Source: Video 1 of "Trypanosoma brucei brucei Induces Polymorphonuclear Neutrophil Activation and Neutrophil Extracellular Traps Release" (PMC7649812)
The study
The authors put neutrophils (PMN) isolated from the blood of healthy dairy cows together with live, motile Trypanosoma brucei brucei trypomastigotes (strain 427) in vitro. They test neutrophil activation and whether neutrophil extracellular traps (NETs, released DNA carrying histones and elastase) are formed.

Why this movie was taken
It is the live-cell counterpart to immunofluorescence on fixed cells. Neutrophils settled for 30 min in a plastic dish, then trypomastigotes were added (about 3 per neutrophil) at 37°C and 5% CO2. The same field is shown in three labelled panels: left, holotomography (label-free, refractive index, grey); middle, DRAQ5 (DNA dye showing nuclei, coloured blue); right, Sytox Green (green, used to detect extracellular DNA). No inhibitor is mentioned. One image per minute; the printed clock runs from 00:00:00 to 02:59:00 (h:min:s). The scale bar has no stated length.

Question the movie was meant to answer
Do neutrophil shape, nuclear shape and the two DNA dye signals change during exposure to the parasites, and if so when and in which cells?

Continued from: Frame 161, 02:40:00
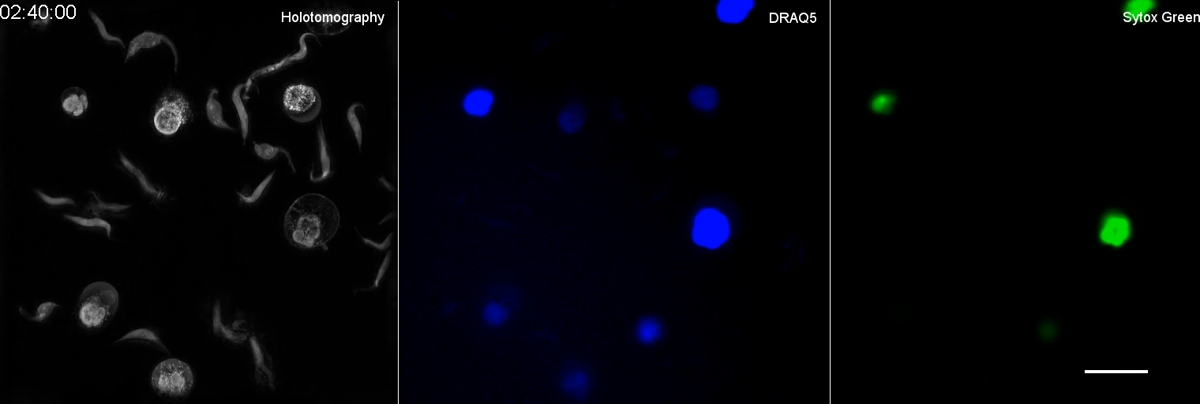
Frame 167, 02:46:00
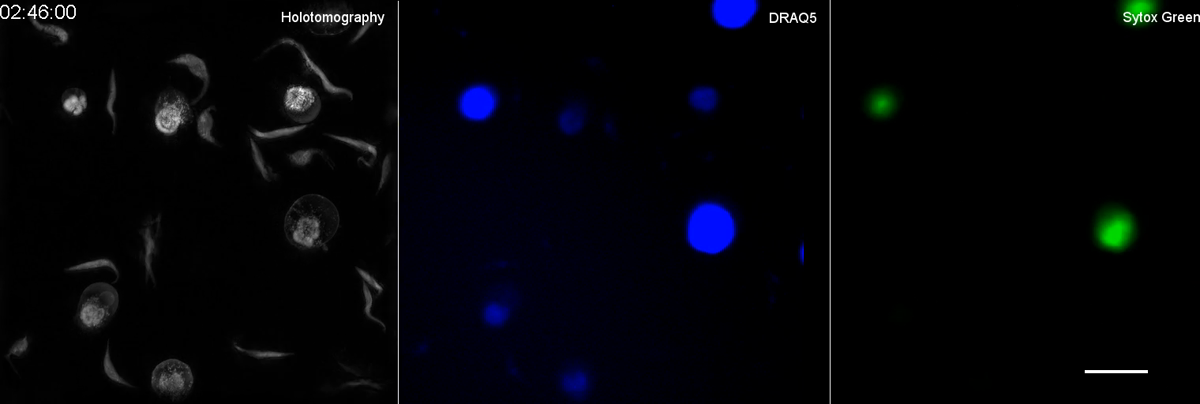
No further neutrophil becomes clearly permeable in these six minutes, and the three leaking cells keep their DNA in the nucleus. The trace of Sytox Green over the lower-left nucleus persists, and a fainter one appears over the bottom cell's nucleus from about 2:44, so slow dye entry may be starting there too. The strong signals broaden at 2:41 and 2:46 and tighten between, all together, so the larger right-hand nucleus at 2:46 is defocus and not late chromatin expansion.

The travelling DNA body alternates between a dim disc and a compact spot, moves back and forth near a star-like or blurred parasite, and is gone by 2:44. This shared movement supports its being towed by or stuck to a live trypanosome, or belonging to a damaged one. Fibrous tangles at 2:44 and 2:46 carry no detectable signal in either DNA dye, further evidence that they are beating flagellates and not NETs.

The V-shaped pair drifts away from the right-hand neutrophil while staying joined, so it is not held by that cell. Other trypanosomes linger for several minutes beside the lower-left, bottom and upper-middle neutrophils, and the long one stays near the upper-right cell, changing pose. Weak adhesion could explain this; neither engulfment nor DNA trapping is visible.

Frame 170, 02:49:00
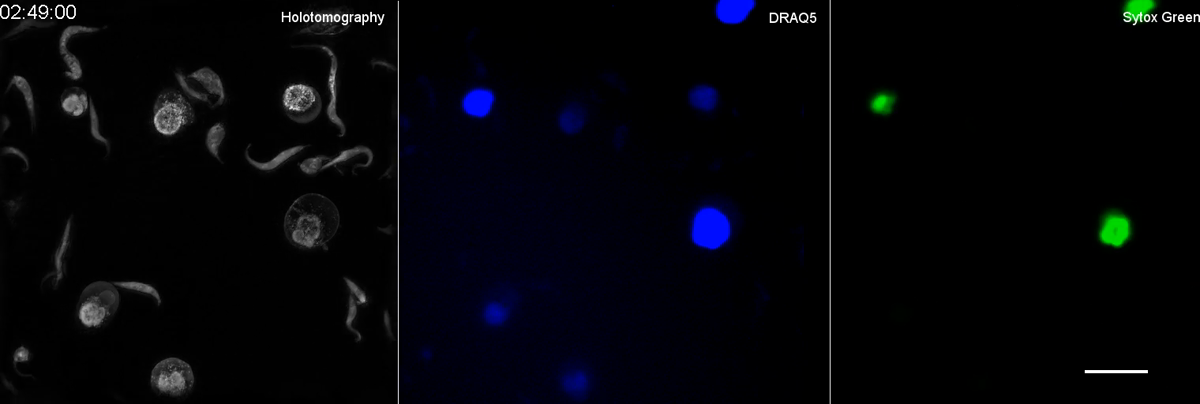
The same three neutrophils remain clearly permeable in these three minutes, while the traces of Sytox Green over the lower-left and bottom nuclei persist and the bottom one grows; the upper-middle and upper-right cells still exclude the dye. The leaking nuclei broaden and tighten together in alternate minutes, which is focus. When sharp, at 2:47 and 2:49, the right-hand cell again shows a compact Sytox Green ring with a small dark centre. Label-free contrast also shows segmented lobes in its core, so its chromatin has stayed in the nucleus for over an hour and a half of leakage, which favours lysis over NET release.

More trypanosomes now hold nearly the same place from minute to minute while bending: two flank the permeable upper-left neutrophil, one touches the lower-left cell, and others lie below the upper-right cell. They exclude Sytox Green, so their membranes are probably intact. They may be tiring or adhering weakly to cells or dish, but blurred swimmers at 2:47 show that others remain vigorous. No DNA strands or engulfment hold them.

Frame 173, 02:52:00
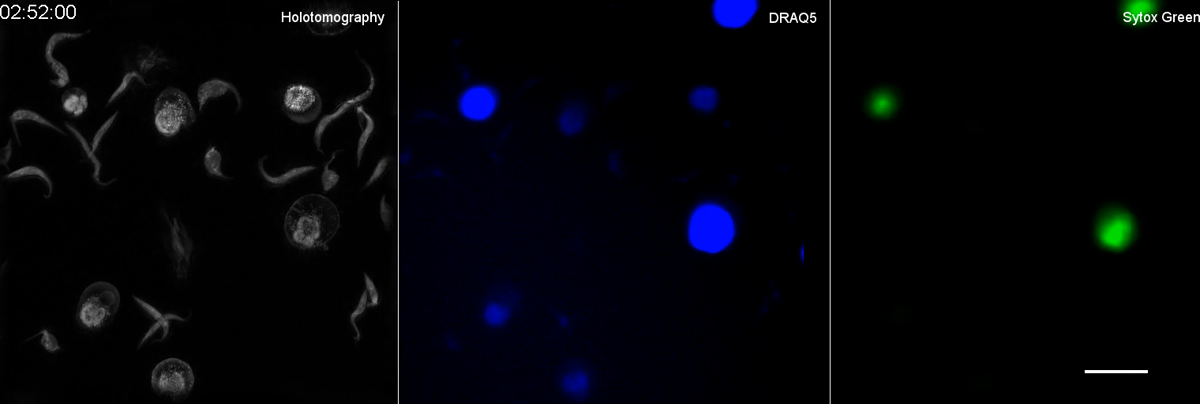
The upper-middle neutrophil is now giving way: the dense rim it has kept around its core fades, its cap widens into a pale, thin-walled balloon, and granules scatter through it. At 2:52 a barely detectable trace of Sytox Green appears over its nucleus. Swelling and leakage therefore arrive close together, resembling the right-hand cell's failure. The three permeable cells stay so, the lower-left and bottom nuclei keep their faint traces, and the upper-right cell still excludes the dye. The leaking nuclei broaden at 2:50 and 2:52 and tighten at 2:51 together, again focus.

The trypanosomes are still motile, and most of their contacts remain reversible. The one touching the lower-left neutrophil has separated by 2:50. By 2:51 a star of several slender arms lies near that cell and holds through 2:52, with a faint DRAQ5 spot near its crossing but no Sytox Green. It could be parasites clumping, incomplete division or chance overlap; there is no sign that NET DNA joins them. More parasites are sharply outlined, perhaps settling or slowing, but a fibrous tangle at 2:52, without detectable DNA signal, is probably a vigorous beater.

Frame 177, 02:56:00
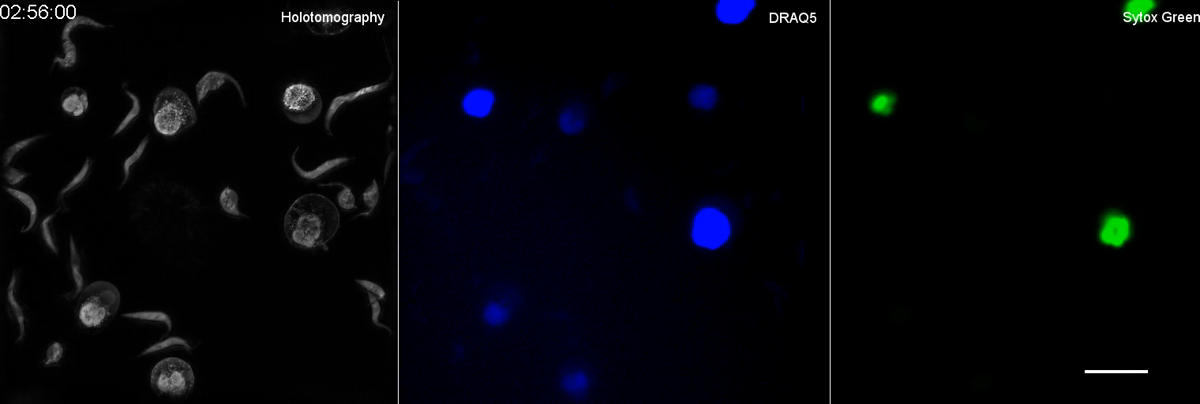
The upper-middle neutrophil continues to fail: Sytox Green over its nucleus, only just detectable at 2:52, is distinct though still very faint by 2:56, while granules lie scattered in its swollen, thin-walled cap. The lower-left and bottom nuclei carry similar faint signals, about one hundredth of the right-hand cell's. Three cells are thus strongly permeable and three more may be starting to leak. The bright nuclei broaden together only at 2:55, again focus, and at 2:56 the right-hand cell's DNA is once more a compact ring with a small dark centre.

Most of the trypanosomes' contacts with each other come apart. The star near the lower-left neutrophil opens at 2:53 and is separate bodies by 2:54, so chance overlap or brief adhesion now fits better than stable clumping. Crossed parasites between the upper neutrophils also part within a minute. The V-shaped pair is the exception, joined for over twenty minutes; since it carries no Sytox Green, division or firm adhesion explains it better than NET DNA.

A short, broad parasite drifts slowly with a faint DRAQ5 spot but no Sytox Green; it may be rounding up, or just tilted. The faint radial haze at 2:56 resembles a NET but carries no detectable DNA signal, so it is probably a beating parasite.

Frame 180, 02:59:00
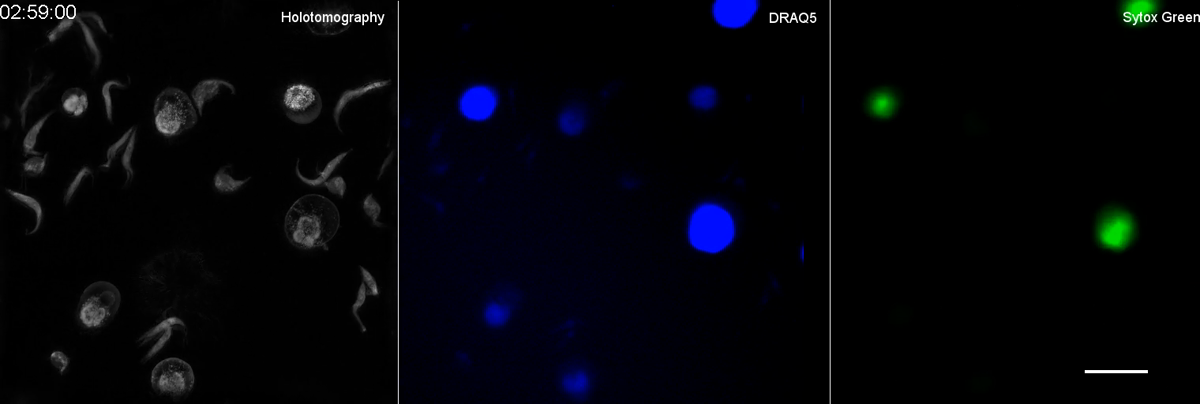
The movie ends with three of the seven visible neutrophils strongly permeable and three more, the upper-middle, lower-left and bottom cells, showing faint nuclear Sytox Green. The lower-left and bottom signals are about as bright as the right-hand cell's was at 1:01, so these cells may be at the start of the same leak. Only the upper-right cell, with its large granule-free cap, remains essentially unstained. The leaking nuclei broaden at 2:57 and 2:59 and tighten at 2:58 together, again focus, and the right-hand cell keeps segmented lobes inside its balloon. Failure has been asynchronous and has not visibly expelled DNA. Lysis or secondary necrosis fits best, though stalled NETosis remains possible. With no parasite-free cells shown, spontaneous ageing or light damage could also contribute.

The trypanosomes outlast this damage: most exclude Sytox Green and still bend or move. Two lying parallel above the bottom neutrophil overlap at 2:58 and form a fork by 2:59, probably chance or brief adhesion, while the V-shaped pair stays joined. The short parasite I thought might be rounding up shows a tapered end, so tilting is likelier. The radial hazes nearby carry no detectable DNA signal, consistent with beating parasites rather than NETs.

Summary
Bovine neutrophils can engulf microbes, degranulate or expel decondensed chromatin as NETs. Here they met fast, flagellated trypanosomes and changed without visibly engulfing any. At 0:00 the neutrophils were mostly round and showed no detectable leakage. By 0:11 one was blebbing, and from about 0:42 the right-hand cell carried a granule-free veil that later ballooned around a shrunken core. It began leaking at about 0:57-1:01, the upper-edge cell at about 1:30-1:39 and the upper-left cell at 2:18-2:21. In each, DRAQ5 rose alongside Sytox Green, probably because dye entered more freely. The DNA stayed in the nucleus, and the two strongly leaking cells that could be seen whole kept segmented or lobed nuclei. From about 2:34 the lower-left, then the bottom and upper-middle cells gained a faint nuclear Sytox Green signal, so by 2:59 only the upper-right of seven visible neutrophils remained essentially unstained. Most trypanosomes excluded the dye and stayed motile. Asynchronous lysis or secondary necrosis fits best; stalled NETosis remains possible.

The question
Partly answered. Neutrophil shape changes clearly: blebs from 0:11, the right-hand veil from 0:42, caps on other cells, and late ballooning of the upper-middle cell from about 2:50. Sytox Green rises strongly in three cells (1:16, 1:58 and 2:21 show them) and faintly in three more by 2:59, always over the nucleus. DRAQ5 first falls in every nucleus over about 25 minutes, probably bleaching or dye redistribution, then slowly recovers even in cells without Sytox Green, so its level alone is not a sign of leakage; saturation and focus also exaggerate nuclear size. Nuclear decondensation is not established, since segments persist at 2:02 and 2:49. No expelled DNA is detectable up to two hours after leakage begins; in other live imaging, ionomycin-treated neutrophils leaked DNA slowly within three hours, whereas necrotic and apoptotic cells retained it (PMC5423591). Fibrous tangles lacking Sytox Green are probably beating parasites. Without a parasite-free control, inhibitors or histone and elastase staining, the movie cannot attribute these changes to trypanosomes or exclude early NETosis.

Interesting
1. Granule-free caps or veils come before leakage: by about fifteen to twenty minutes in the right-hand cell, and by over an hour in others that take up a little Sytox Green only at the end. The upper-right cell keeps its cap almost unstained. Swelling may be an early, tolerated stage of injury. The order is clear, the mechanism uncertain. Test with osmotic protectants, membrane and actin reporters, and calcium imaging.

2. Leakage takes two forms: the right-hand cell balloons, and the upper-middle cell starts to do so, while the upper-left cell loses cytoplasm around distinct lobes. These could be lytic swelling and late apoptosis. Confidence is low, with so few cells. Test with annexin V, caspase and gasdermin reporters, with and without parasites and light exposure.

3. More trypanosomes occupy the focal plane late, from three at 0:00 to more than a dozen at 2:59, many lingering beside neutrophils. One pair stays joined from 2:32 to the end, perhaps a division, but division alone is unlikely to explain the increase in three hours. Settling, slowing, weak adhesion or attraction could. The increase is clear, its cause unknown. Test by fast tracking with and without neutrophils, and with DNase.

